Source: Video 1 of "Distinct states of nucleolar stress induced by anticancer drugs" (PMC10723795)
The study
The authors look for ways to measure from images how drugs affect the nucleolus, the nuclear compartment where ribosomes are made, and screen a library of anticancer compounds in cultured human cells. They also film live cells carrying GFP-tagged nucleolar proteins.

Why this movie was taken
It is part of the groundwork for the image-based measurement. A human RPE1 cell (hTERT-immortalized, not cancer-derived) stably expresses eGFP-nucleolin, a marker of the granular component of the nucleolus. It is treated with 2.5 µM CX-5461, a small-molecule inhibitor of RNA polymerase I, the enzyme that transcribes ribosomal RNA genes. Left panel: eGFP-nucleolin fluorescence in greyscale. Right panel: the same field with the fluorescence in green over phase contrast. Live spinning-disk imaging, 60x objective; the methods describe Z-stacks processed as maximum projections. The printed clock gives minutes after drug addition, from 0 to 59 min. Scale bar 10 µm.

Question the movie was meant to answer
Does the appearance of the nucleoli, or the distribution of eGFP-nucleolin within the nucleus, change after the inhibitor is added, and if so how and when?

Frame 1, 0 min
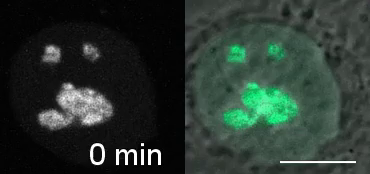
The nucleus of this RPE1 cell keeps its ribosome factories in nucleoli, condensates built around active ribosomal RNA genes. In human cells generally, RNA polymerase I transcribes these genes at the border of the fibrillar centres. The new pre-rRNA is processed in the dense fibrillar component and then moves out into the granular component, where ribosomal subunits assemble. Nucleolin, an RNA-binding protein tagged here with eGFP, marks that outer compartment and exchanges with the nucleoplasm, so its distribution depends partly on how much nascent rRNA is there to bind. CX-5461 should cut that supply, and the experiment asks whether nucleolar shape and nucleolin retention depend on it.

At time zero the nucleoli look like those of a cell still making rRNA. Nucleolin is strongly concentrated in one large, lobed nucleolus about 7 µm long, with a smaller lobe joined by a thin bridge, and in two separate nucleoli about 2 µm across; the nucleoplasm holds only a faint haze. The irregular outlines suggest that many active rDNA units hold the condensate out of a relaxed, round shape. The dimmer patches inside may be fibrillar centres excluding nucleolin, though noise and the projection through depth prevent certainty. Transcription itself is not measured, so this is the baseline.

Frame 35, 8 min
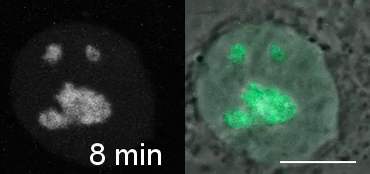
The nucleoli are starting to lose nucleolin to the nucleoplasm, while their architecture largely holds. Nucleolin dims in the large nucleolus and in both small ones, most clearly from about 5 to 8 min, as the nucleoplasmic haze brightens slightly. Bleaching alone would dim both pools, so the opposite changes point to protein leaving the granular component.

Probably fewer new transcripts are entering this compartment. In other work CX-5461 blocks Pol I initiation or promoter release, so polymerases already on the genes could finish their runs and pre-rRNA would drain over minutes, freeing nucleolin. The drug also stabilizes G-quadruplexes, which nucleolin binds, so altered binding is another possibility.

The large nucleolus keeps its lobes and bridge, but its interior looks more even and its lower notch is shallower. This may be early relaxation, though slight defocus could also soften it. Nucleolin release thus precedes any major rounding.

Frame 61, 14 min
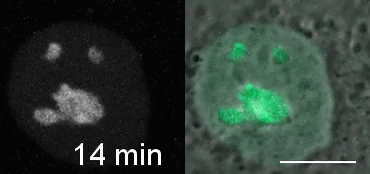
The granular component is now contracting as well as losing nucleolin. The large nucleolus loses about an eighth of its outlined area and its side lobe flattens. The small nucleoli don't respond alike. The brighter one keeps most of its nucleolin and narrows along one axis, so it begins to lengthen; its partner dims by about a fifth but changes little in size. Perhaps the dimmer one holds fewer active rRNA genes, although a small change in focus could add to the difference. The nucleoplasmic haze brightens by about a fifth over the same minutes, which favours release over bleaching more firmly than at 8 min.

The change is gradual, with no abrupt step, as expected if pre-rRNA and maturing subunits keep leaving while little new transcript arrives. The compartment would then lose both its bulk and its nucleolin-binding sites, but RNA content is not measured here.

The nucleolus is shrinking without rounding: its pointed upper lobe and thin bridge persist. The shallower notch I read as possible relaxation at 8 min has not developed further, so that reading is weaker. Remaining rDNA or perinucleolar chromatin attachments may still be holding the shape.

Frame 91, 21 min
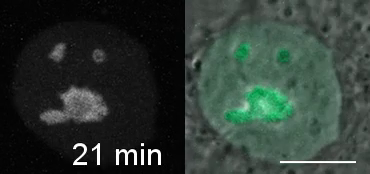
The nucleoli have begun to change shape as well as lose nucleolin. In the large nucleolus the pointed upper lobe blunts gradually, most visibly by 19 to 21 min, and the main body shortens by roughly half a micrometre. Whatever held that lobe out at 14 min is giving way, probably as rDNA units fall silent and the condensate's surface tension pulls it in. The side lobe stays joined, now thinner. Relaxation is not uniform: the brighter small nucleolus stretches instead, reaching nearly twice as long as wide at about 18 min, so something, perhaps attached chromatin, still pulls or holds it.

The dimmer small nucleolus becomes rounder and shows a nucleolin-poor centre inside a thin rim, most consistently from 18 to 21 min. A similar dark spot came and went during the first 10 min, so it isn't a new structure made by the drug. It may be fibrillar material, an emptied interior, or chromatin: in HeLa cells given CX-5461, chromatin tunnels appear and disappear inside nucleoli within the hour (PMC9385865). The large nucleolus also turns dimmer at its centre than near its rim from about 18 min. Nucleolar dimming levels off at that time, while nucleoplasmic nucleolin holds roughly steady, so the fastest loss of brightness may be over.

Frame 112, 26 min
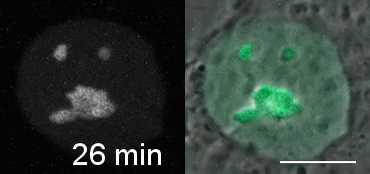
The nucleoli keep contracting, but the large one is not becoming a sphere. Its outlined area falls by roughly an eighth in 5 min, yet its outline stays angular, the side lobe tilts on a bridge that still holds, and the end away from that lobe draws out into a blunt projection. The rounding I described at 21 min has therefore stalled while shrinkage continues; rDNA or surrounding chromatin probably still anchors this nucleolus at several points, which stand out as the body between them contracts. The elongated small nucleolus, perhaps with fewer anchors, becomes more compact.

The dimmer small nucleolus loses its clear ring: the nucleolin-poor centre fills by about 23 to 24 min, and the pale centre of the large nucleolus evens out too. This argues against a stable, sizeable core, although a core could have shifted or be hidden by focus and low signal.

In the large nucleolus, nucleolin now looks patchier, with a brighter region at the projecting end. Dimming has stopped there, and the brighter small nucleolus gains brightness as it contracts, so the remaining nucleolin is probably being concentrated. The nucleoplasmic pool brightens by about 15% over the same minutes, as continued release would predict, but a small focus change could lift both pools together. The nucleus has also begun to drift, carrying all three nucleoli with it.

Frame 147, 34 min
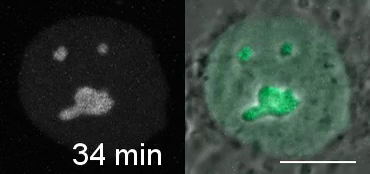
The large nucleolus is rounding again, so the stall in rounding I described at 26 min was temporary; its shrinkage never paused. Its full length, side lobe included, falls from about 8.5 to 7.3 µm, and the angular corner above the bridge smooths out, mostly by 31 min. The side lobe is drawn about 1 µm closer, and the bridge becomes a smoother, more even neck. This is how a liquid-like condensate behaves when surface tension overcomes the attachments holding it out, probably as more rDNA units fall silent. The attachments don't all yield together: a small knob on the far shoulder stands out at 29 to 32 min before it partly merges, and the side lobe remains a handle.

The two small nucleoli also become more compact. Nucleolin no longer dims in any nucleolus, and the nucleoplasmic pool is steady. The large nucleolus loses about a fifth of its outlined area while brightening only slightly, so unless it thickens in depth it is still losing material. Steady brightness probably means that the granular component keeps a near-constant nucleolin concentration as it shrinks, not that release has ended. The brighter end seen at 26 min has evened out, which weakens my idea that binding sites were gathering there.

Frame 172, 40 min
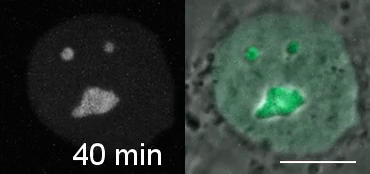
The large nucleolus is now absorbing its side lobe. The handle that stood out at 34 min shortens and its neck broadens into a tapered shoulder, mostly between 36 and 38 min, so the whole nucleolus shrinks from about 7.2 to 6.3 µm long. A connected droplet can either pinch off at the neck or flow together; this one flows together, which supports the liquid-like relaxation I proposed. Tilting of the lobe in depth could foreshorten it, but would not by itself fill in the neck.

A small tip still projects at 40 min, and the opposite end stays pointed even as the shoulder knob smooths out. Probably rDNA or heterochromatin still tethers both ends, leaving a body stretched between them.

The brighter small nucleolus becomes smooth and nearly circular by 38 min, as expected of a small condensate with few tethers. Its partner remains dimmer. Nucleoplasmic nucleolin is steady, but the large nucleolus loses another sixth of its outlined area without growing brighter. Either it is thickening as it rounds or material still leaves too slowly to lift the much larger nucleoplasmic pool.

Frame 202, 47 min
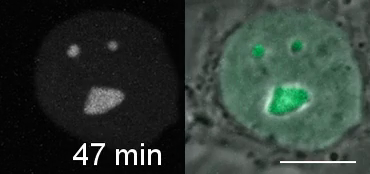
The large nucleolus finishes drawing in its side lobe, whose remnant was still a protruding tip at 40 min. The tip retracts steadily and the concave shoulder beside it fills, mostly by 44 min, leaving one nearly straight edge. The long axis shortens from about 6.3 to 5.5 µm, and the opposite end blunts early in the interval. The lobe has merged without pinching off, consistent with surface tension reshaping a condensate that can still flow.

The result is a blunt wedge, not a sphere. Its persistent corners probably mark where rDNA or surrounding heterochromatin still holds the surface, although slow flow in a viscous granular component could also delay rounding.

The small nucleoli stay compact and change little. The dimmer one remains dark in phase contrast, so it probably keeps dense material despite holding less nucleolin, which argues against the emptied interior I considered at 21 min. Nucleolin brightness stays roughly steady in the nucleoli and the nucleoplasm, but the large nucleolus keeps losing outlined area, so a slow further loss of material can't be excluded.

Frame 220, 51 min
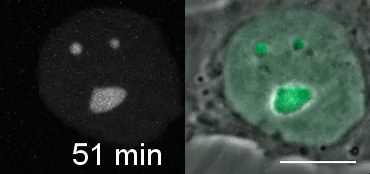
The large nucleolus continues its slow relaxation, now at the corner left by the absorbed side lobe. This acute corner draws in and blunts gradually from about 48 min, so the adjoining straight edge becomes shorter and more upright. The long axis loses roughly 0.4 to 0.5 µm. The persistent corner I described at 47 min was therefore not fixed: it either lost a tether or was still flowing slowly. The opposite end stays tapered, so it is now the better candidate for a remaining rDNA or heterochromatin attachment.

The two small nucleoli hold their size and nearly round shape, as expected of condensates already close to their relaxed form. Nucleolin brightness shows no clear change in any nucleolus or in the nucleoplasm, so most of what happens here is reshaping, with only a small further loss of area in the large nucleolus.

The whole nucleus shifts slightly with its nucleoli, and smooth, organelle-free areas edged by a bright phase halo open beside the cytoplasm. Probably these are gaps left as the cell's own margin retracts, though a smooth neighbouring cell could look similar. A shared displacement doesn't explain one corner blunting.

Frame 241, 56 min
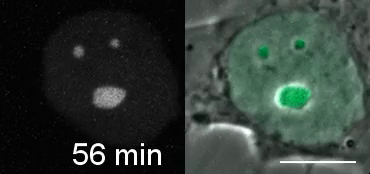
The large nucleolus loses its wedge shape and becomes a compact, slightly tapered oval. The corner left by the absorbed side lobe draws in, mostly between 53 and 54 min, and the tapered opposite end then blunts. The long axis falls from about 5.0 to 4.3 µm. I had taken that tapered end as the likeliest remaining anchor, but it too is yielding, so any rDNA or heterochromatin tether there is weak or giving way. Surface tension in a still-fluid granular component would explain this late rounding.

The outlined area falls by about a fifth while nucleolin in it brightens by about 10%, and the nucleolus looks darker in phase contrast. The granular component is therefore probably becoming denser or thicker as it rounds. The nucleoplasmic pool dims slightly instead of rising, so no release is visible, although a small loss may be spread too thinly to detect.

The nucleus narrows by more than 1 µm, drawing in from both sides, and the brighter small nucleolus moves inward with the nearer edge and dims. The organelle-free areas around the cell widen at the same time. Probably the cell is retracting and its cytoskeleton is deforming the nucleus; a focus change could contribute to the dimming.

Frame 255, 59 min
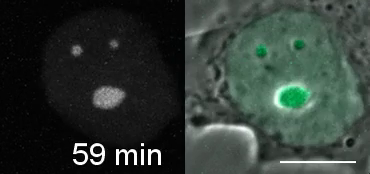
The large nucleolus has nearly stopped shrinking and is now mainly smoothing its surface. Its long axis stays near 4.3 µm, while the remaining shoulder beside its tapered end flattens, turning a blunt oval into an egg shape. That end still narrows to a tip, so my 56 min view that it was yielding was only partly right: a last rDNA or heterochromatin tether, or slow viscous flow, may still hold it. The brighter small nucleolus becomes rounder and shifts slightly outward as the nuclear edge beside it relaxes by a few tenths of a micrometre. The opposite edge keeps drawing in, so the nucleus as a whole stays narrowed. Slender phase-dark organelles, probably mitochondria, keep rearranging beside the nucleus, so the cytoplasm remains active.

Nucleolin shows no clear further release in these last minutes. Over the hour, the nucleoli lost brightness mainly in the first 18 min, then kept shrinking at nearly constant brightness, and none dispersed. The brighter small nucleolus was already round at 38 min, yet lost more of its outlined area without brightening, so rounding alone doesn't explain the shrinkage; some material has probably left. This fits loss of nascent rRNA letting the granular component shrink and relax, although without RNA measurements or an untreated cell the cause remains inferred.

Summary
Nucleoli are condensates built around active ribosomal RNA genes, and nucleolin stays in their granular component partly by binding nascent rRNA. CX-5461 should cut that supply by blocking RNA polymerase I; in human fibroblasts it lowered the 47S precursor by about 70% within 30 min (PMC5226549). At 0 min this cell has one large, multilobed nucleolus and two small ones, all rich in nucleolin. By 5 to 8 min the nucleoli dim while the nucleoplasm brightens, so nucleolin begins to leave before shape or size changes much. Contraction starts at about 9 to 10 min, and lobes start to blunt by 19 to 21 min. The brighter small nucleolus first stretches until about 18 min; both small ones are nearly round by about 34 to 38 min. The large one shrinks throughout but rounds in steps: rounding pauses near 26 min, its corner smooths by 34 min, the side lobe is absorbed between 36 and 47 min, and it ends as an egg-shaped body about 4.3 µm long. Probably, loss of pre-rRNA and of rDNA activity lets surface tension reshape a still-fluid granular component. No nucleolus disperses.

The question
Yes, both appearance and distribution change. Nucleolin brightness in the large nucleolus falls by over a third, almost all before 18 min, and the nucleoplasm brightens by about half by 26 min (compare 0, 21 and 26 min). The nucleoli then shrink and lose their lobes at nearly constant brightness (34, 51 and 59 min), leaving smooth, compact bodies that still concentrate nucleolin. The change is gradual, with redistribution detectable before rounding. The movie answers clearly how and when this cell changes. It answers only partly whether Pol I inhibition is the cause: it shows one cell, with no vehicle control and no rRNA measurement. Independent support comes from HeLa cells, whose nucleoli also shrink and become compact within an hour of CX-5461, detectably after about 20 min (PMC9385865). Bleaching may add to the nucleolar dimming but cannot explain a brighter nucleoplasm.

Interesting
1. The large nucleolus, side lobe included, loses about 70% of its projected area (roughly 33 to 9 µm²) and becomes darker in phase contrast. Thickening or higher density could account for part of this, but the brighter small nucleolus keeps shrinking after it is already round, without brightening, so the nucleoli probably also lose material. The area loss is certain, the share of each cause is not. Calibrated Z-stacks with summed intensity and quantitative phase imaging would separate these.

2. The small nucleoli round about 20 min before the large one, which ends still tapered. Smaller droplets relax faster, but fewer rDNA tethers would give the same order, and the early stretching of one small nucleolus suggests that tethers matter. Confidence is moderate. Relaxation time could be plotted against size across many cells, with rDNA labelled.

3. The small nucleoli stay about 5 µm apart and never fuse, although the connected side lobe merges readily. Merging isn't the only outcome: in the study's film of NPM1 under the same drug, a connected lobe pinches off at about 35 min. Chromatin probably holds separate nucleoli in place, and neck width or tether position may decide between merging and pinching. The spacing is clear, the mechanism is a guess. Tracking labelled rDNA, with and without chromatin loosening, would test it.

